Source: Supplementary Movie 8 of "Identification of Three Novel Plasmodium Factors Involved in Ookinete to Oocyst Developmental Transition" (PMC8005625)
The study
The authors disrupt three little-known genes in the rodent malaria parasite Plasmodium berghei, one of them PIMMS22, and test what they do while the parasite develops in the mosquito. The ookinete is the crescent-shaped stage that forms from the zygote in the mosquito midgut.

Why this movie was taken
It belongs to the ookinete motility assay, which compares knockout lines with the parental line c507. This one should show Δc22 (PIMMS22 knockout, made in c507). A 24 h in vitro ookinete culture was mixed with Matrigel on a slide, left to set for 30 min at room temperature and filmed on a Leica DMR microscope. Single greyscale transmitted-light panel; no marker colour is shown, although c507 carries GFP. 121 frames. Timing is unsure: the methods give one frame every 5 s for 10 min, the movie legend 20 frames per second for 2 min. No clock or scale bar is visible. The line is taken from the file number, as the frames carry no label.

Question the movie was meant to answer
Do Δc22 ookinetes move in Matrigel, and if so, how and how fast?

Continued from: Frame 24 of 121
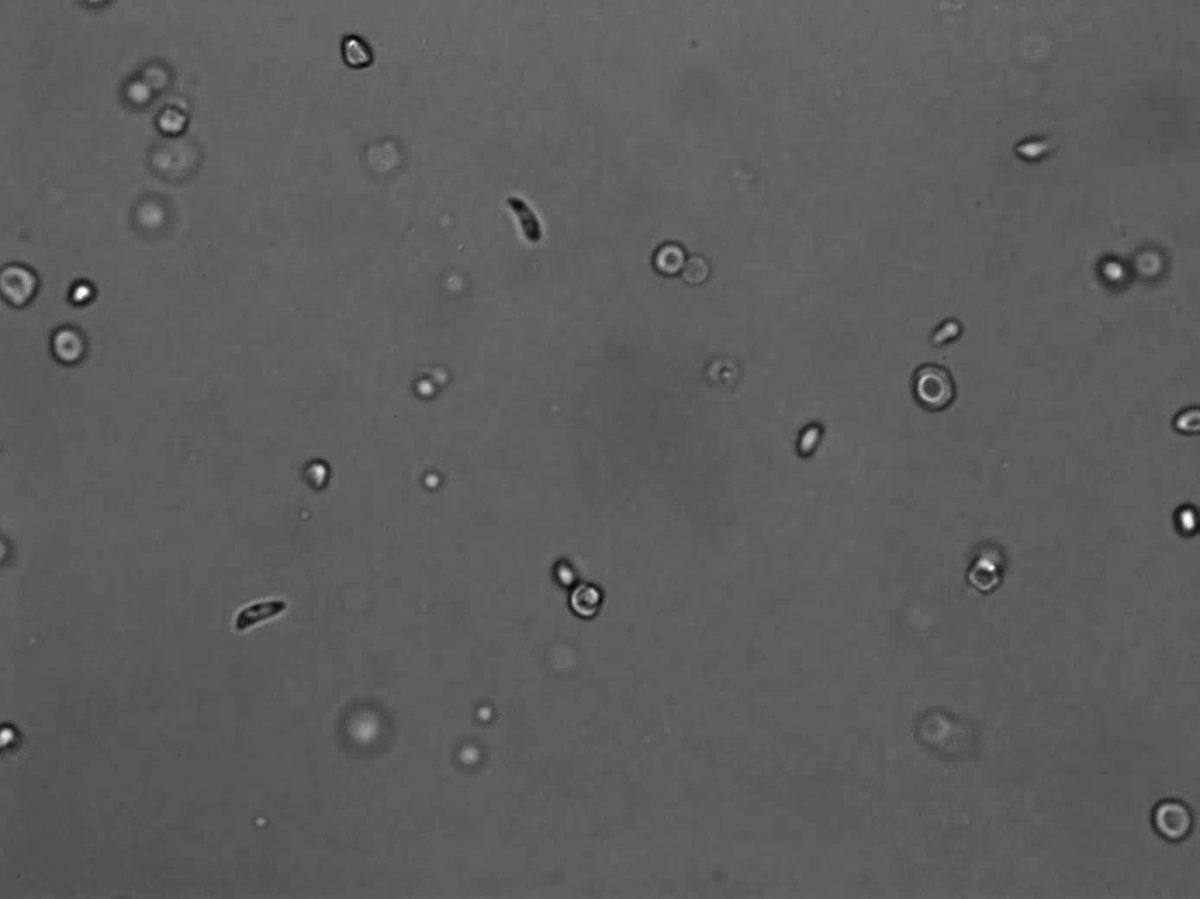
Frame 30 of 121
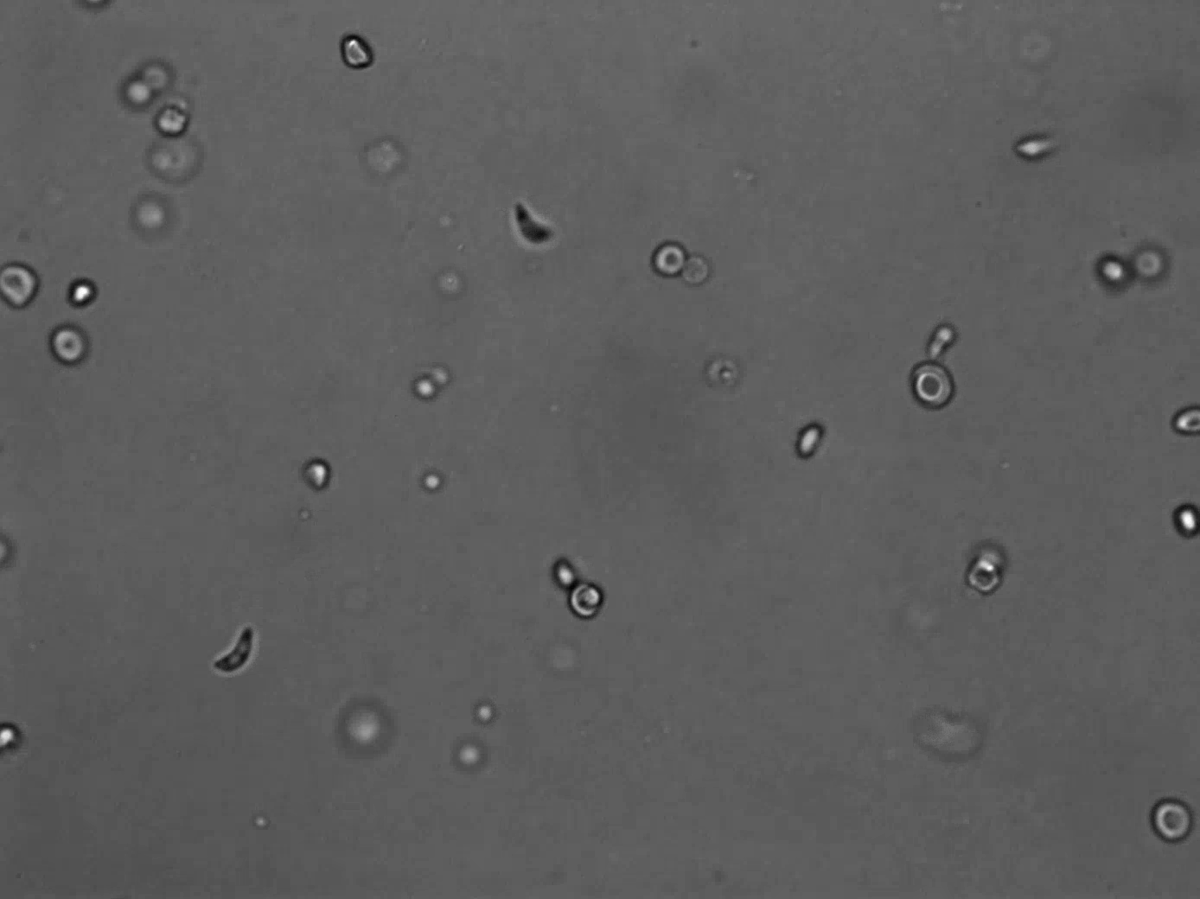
The faster ookinete speeds up while completing another probable half-roll. Its leading end first curls into a strong crescent, the body then straightens, and the bend returns with the concave side reversed. Both ends advance about 0.8 of a body length, or roughly 16–20 µm/min at 5 s per frame, as fast as its best earlier spells but sustained for longer. The continued, evenly timed reversals strengthen the picture of a rigid, bent pellicle corkscrewing under thrust, with about one body length gained per full roll.

The lone ookinete slows: its rear follows by only about 0.2 of a body length. Yet its crescent also reverses, and its leading end swings toward the new concave side. It is probably rolling too, so rotation and forward progress need not keep the same ratio, perhaps because adhesion slips or part of its path runs in depth. If this is Δc22, both parasites retain helical motility without PIMMS22.

The retort-like cell advances until its narrow end reaches the outline of the large rounded cell. That cell has itself come about 0.15 of an ookinete length to meet it, again suggesting that the parasite pulls on the gel. The blurred body lengthens crosswise with little net movement.

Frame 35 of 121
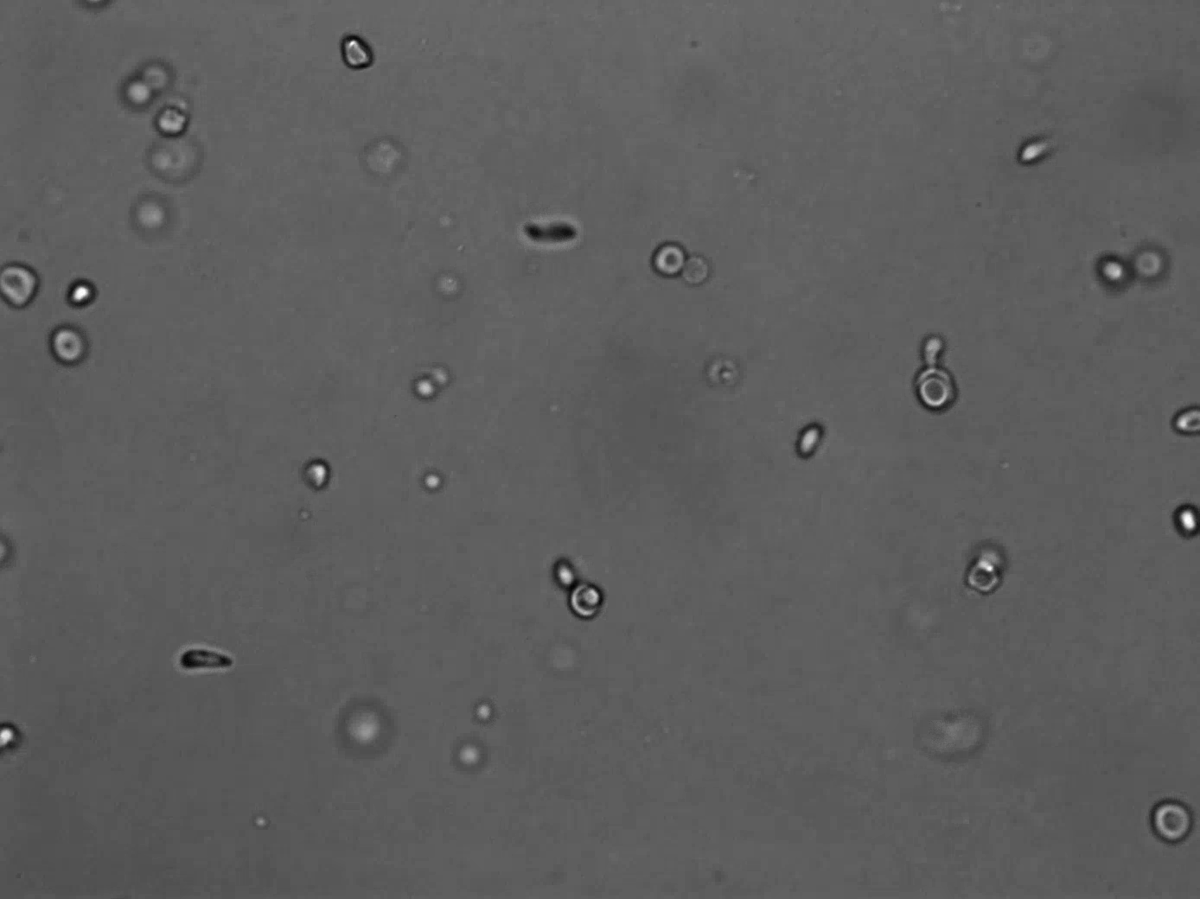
Both ookinetes keep corkscrewing forward, and each now turns through the edge-on part of its roll. The faster one advances both ends by about 0.7 of a body length, or roughly 16–20 µm/min at 5 s per frame. Its crescent flattens within three frames while its axis swings more than 40° toward the former concave side.

The lone ookinete recovers from its slow spell: its rear now follows by about half a body length (about 11–14 µm/min), and its crescent also opens to a straight profile. Its speed therefore varies over tens of seconds, which fits changing grip on the gel better than a failing motor. If this is Δc22, thrust and roll still persist without PIMMS22.

The retort-like cell swings upright and presses closer to the large rounded cell. Having earlier crept toward the parasite, that cell now reverses and moves slightly ahead of it, while most neighbours hold still. Pulling on the gel has probably given way to contact and pushing, although recoil of the gel would look similar. The blurred body barely changes.

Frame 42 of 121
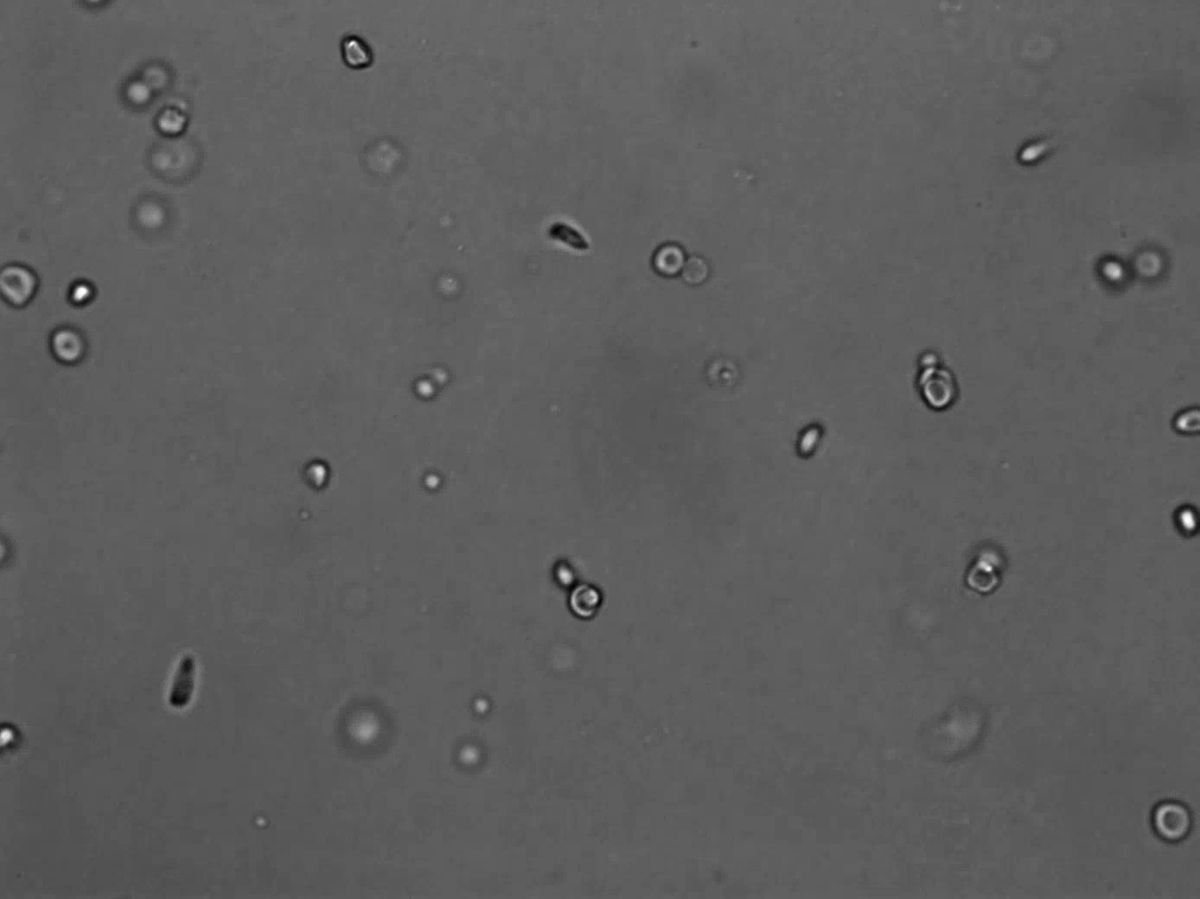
Both ookinetes swing from the straight phase into a crescent and out again, and steering is strongest while the bend is in view. The faster one, whose front now looks distinctly blunt, dips that end toward its concave side and pivots by about 75–80°, then straightens. Its rear follows by 0.8–0.9 of a body length, or roughly 14–18 µm/min at 5 s per frame, with most of the advance early. The other, which began alone, turns only about 30° and advances about 0.45 of a body length, roughly 8–9 µm/min, ending with a shorter profile that suggests tilt in depth. Pace and turning therefore fluctuate in both cells, probably with grip and path depth, while the motor stays active. If this is Δc22, that holds without PIMMS22.

The retort-like cell now overlaps the large rounded cell, which goes from round to oval. This strengthens the case for contact and pushing, although sliding over or under it cannot be separated from entry in one focal plane. The blurred body turns again, in keeping with slow activity out of focus.

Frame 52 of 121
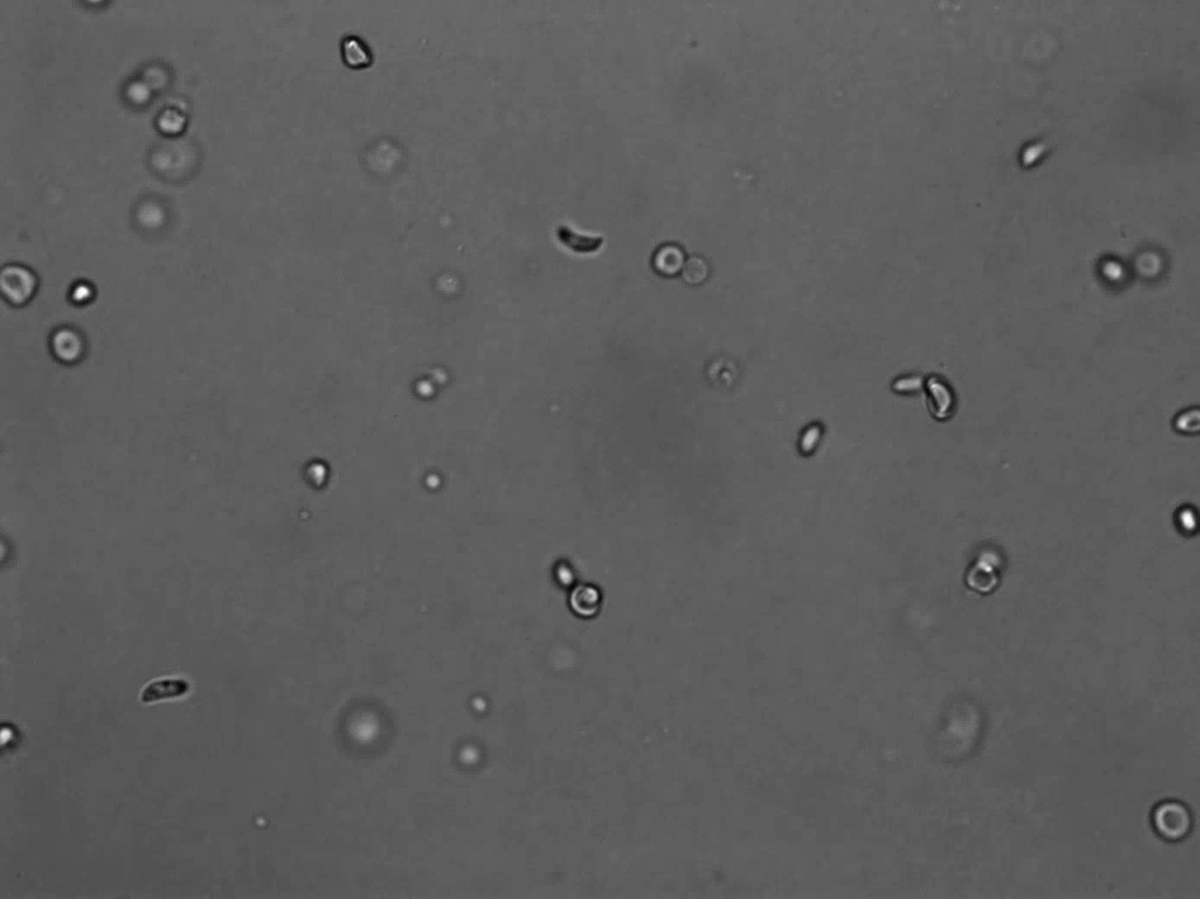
The two ookinetes now glide at clearly different rates. The blunt-fronted one swings that end toward its concave side as its crescent comes into view, pivots about 65°, then straightens with a hint of the opposite bend, as in another half-roll. Its rear follows by about 0.5–0.6 of a body length, or roughly 6–9 µm/min at 5 s per frame. The other advances only about a quarter of a length (3–4 µm/min) while opening from a short, straight profile into a crescent. Roll therefore continues while progress nearly stalls, which fits slipping adhesion or travel in depth. If this is Δc22, slow spells like this need not mean a motility defect, since this cell was fast before.

The retort-like cell disappears at the top of the large rounded cell, and an elongated body then emerges from its side. It has probably passed over, under or through that cell, which is now indented and narrow. Mechanical deformation is likely; true entry cannot be shown.

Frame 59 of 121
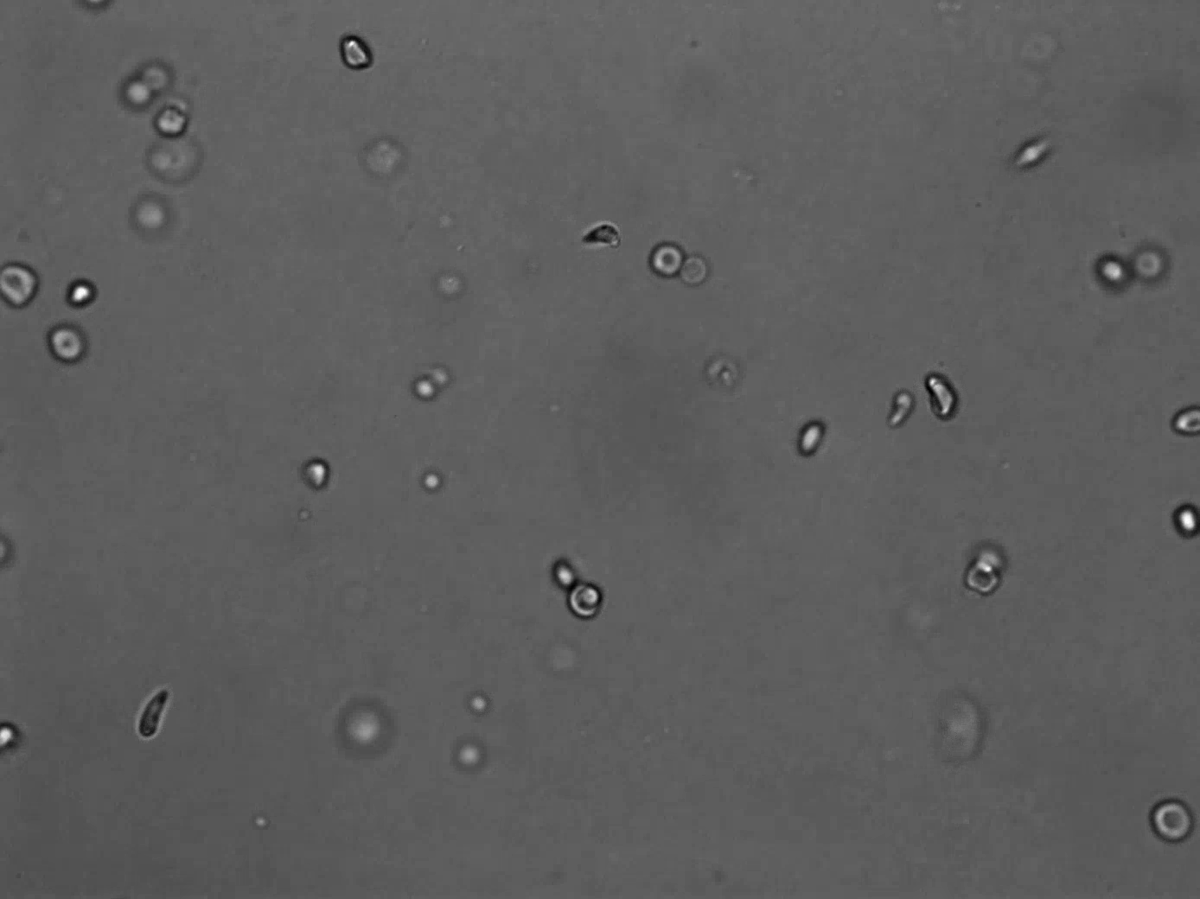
The ookinete that had nearly stalled regains its grip, supporting uneven adhesion or travel in depth rather than motor failure. It barely advances at first, then its rear follows by about half a body length overall (roughly 8–10 µm/min at 5 s per frame). Its crescent shortens and reverses, and the front curls sharply toward the new concave side, as in another half-roll with tilt, though local flexing at the tip is possible.

The blunt-fronted ookinete turns about 50° toward its concave side, then straightens, its rear advancing about 0.4 of a length (7–8 µm/min). If this is Δc22, both still glide helically without PIMMS22.

The retort-like cell pulls free of the large rounded cell, foreshortens to a dot, then re-extends narrow end first on a new course. It therefore did not stay inside. Its neighbour remains narrow and indented, from lasting deformation or being turned edge-on.

An out-of-focus body lengthens into a tapered spindle, in keeping with a third ookinete tilting toward the focal plane.

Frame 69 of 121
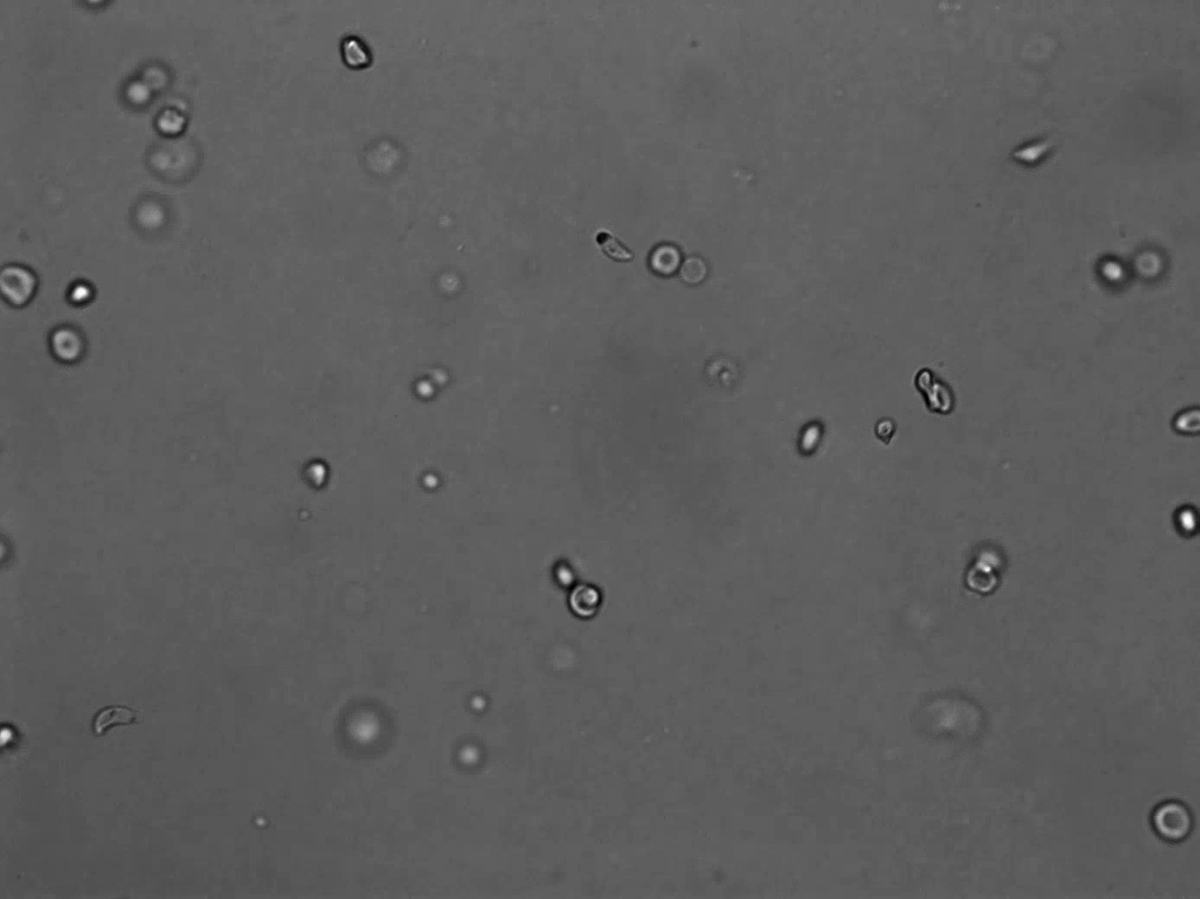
Both ookinetes keep gliding helically, and both are now also changing depth. The blunt-fronted one speeds up again. Its front curls sharply, it passes through a short, straight profile, then opens into a thin crescent bent the other way, as another half-roll would do, and its axis ends about 45–50° round. Its rear follows by about 0.75 of a body length, roughly 9–11 µm/min at 5 s per frame. Its dark body turns clear and thin-edged while stationary cells keep their appearance, so it is probably crossing the focal plane, and its true path is longer than its track. The other uncurls within a few frames and heads diagonally toward the rounded pair, advancing only about a third of a length (4–5 µm/min); its front is clear and its rear still dark, so it too lies tilted across the plane. If this is Δc22, speed still fluctuates within cells rather than failing.

The retort-like cell advances narrow end first, then foreshortens, probably turning in depth. Its former neighbour nevertheless reshapes into two unequal lobes without visible contact. It may be damaged or rotating, or a second body may lie in or against it.

The large blurred body turns crosswise again, without much progress.

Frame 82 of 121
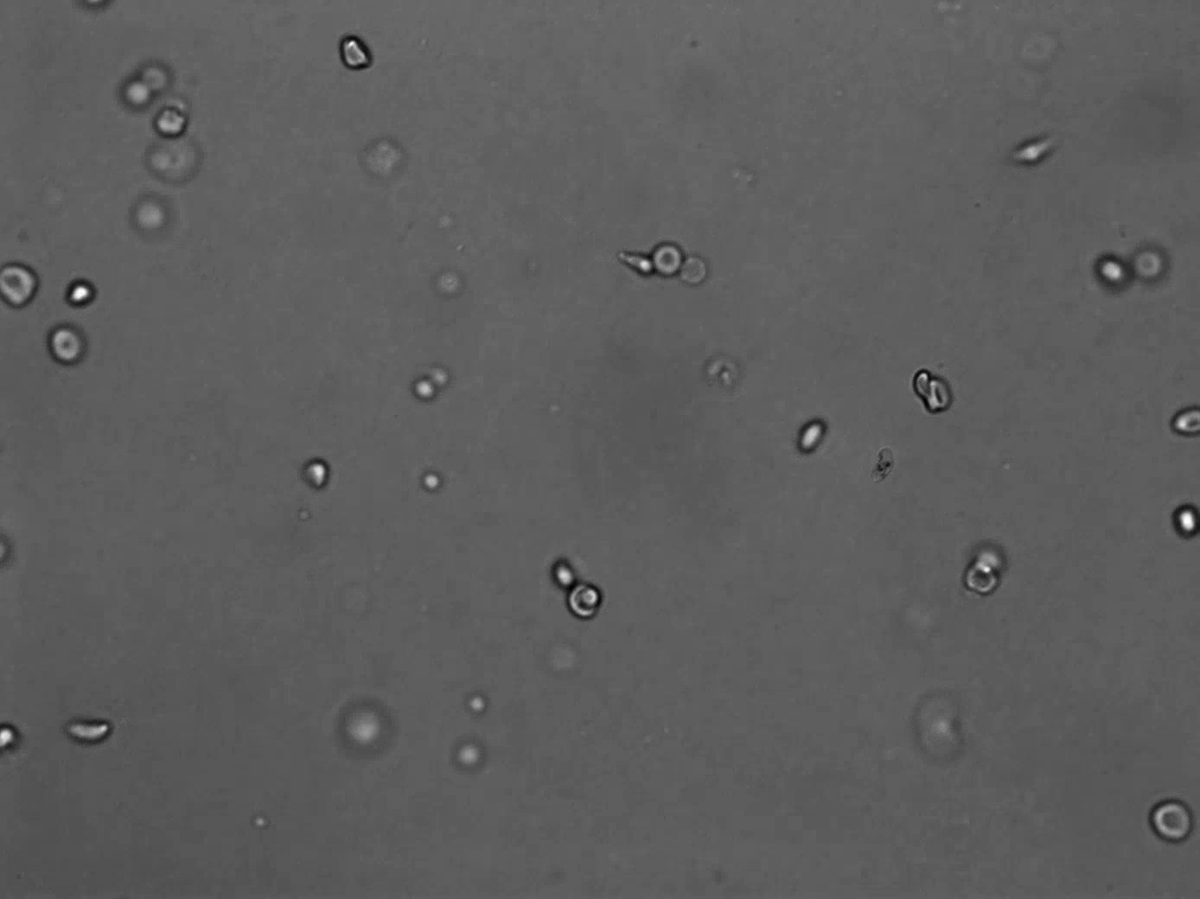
The ookinete heading for the rounded pair now meets the nearer cell, and its front is held while its rear keeps drawing up. Its rear advances about half a body length overall, or roughly 5–6 µm/min at 5 s per frame, about half of it after the front has come up against the cell, so the body shortens in view. The rounded cell barely shifts, so there is no clear shove. The front is bright and the rear tapers faintly, as if the parasite is tilting over or under the cell; attachment is also possible, but entry is not shown.

The blunt-fronted ookinete glides about 0.5–0.6 of a length, at a similar pace. It first steers toward its concave side and narrows, then its bend reverses and it turns about 45° the other way, probably another half-roll. Its body, dark until recently, now looks bright, so it has probably passed right through the focal plane, and some of its apparent slowing may be travel in depth. If this is Δc22, helical motility persists.

The retort-like cell advances narrow end first by about three-quarters of an ookinete length. Dark grains appear inside it as its focus changes; these could be retained hemozoin, which would support a parasite identity. The blurred body turns upright with little progress.

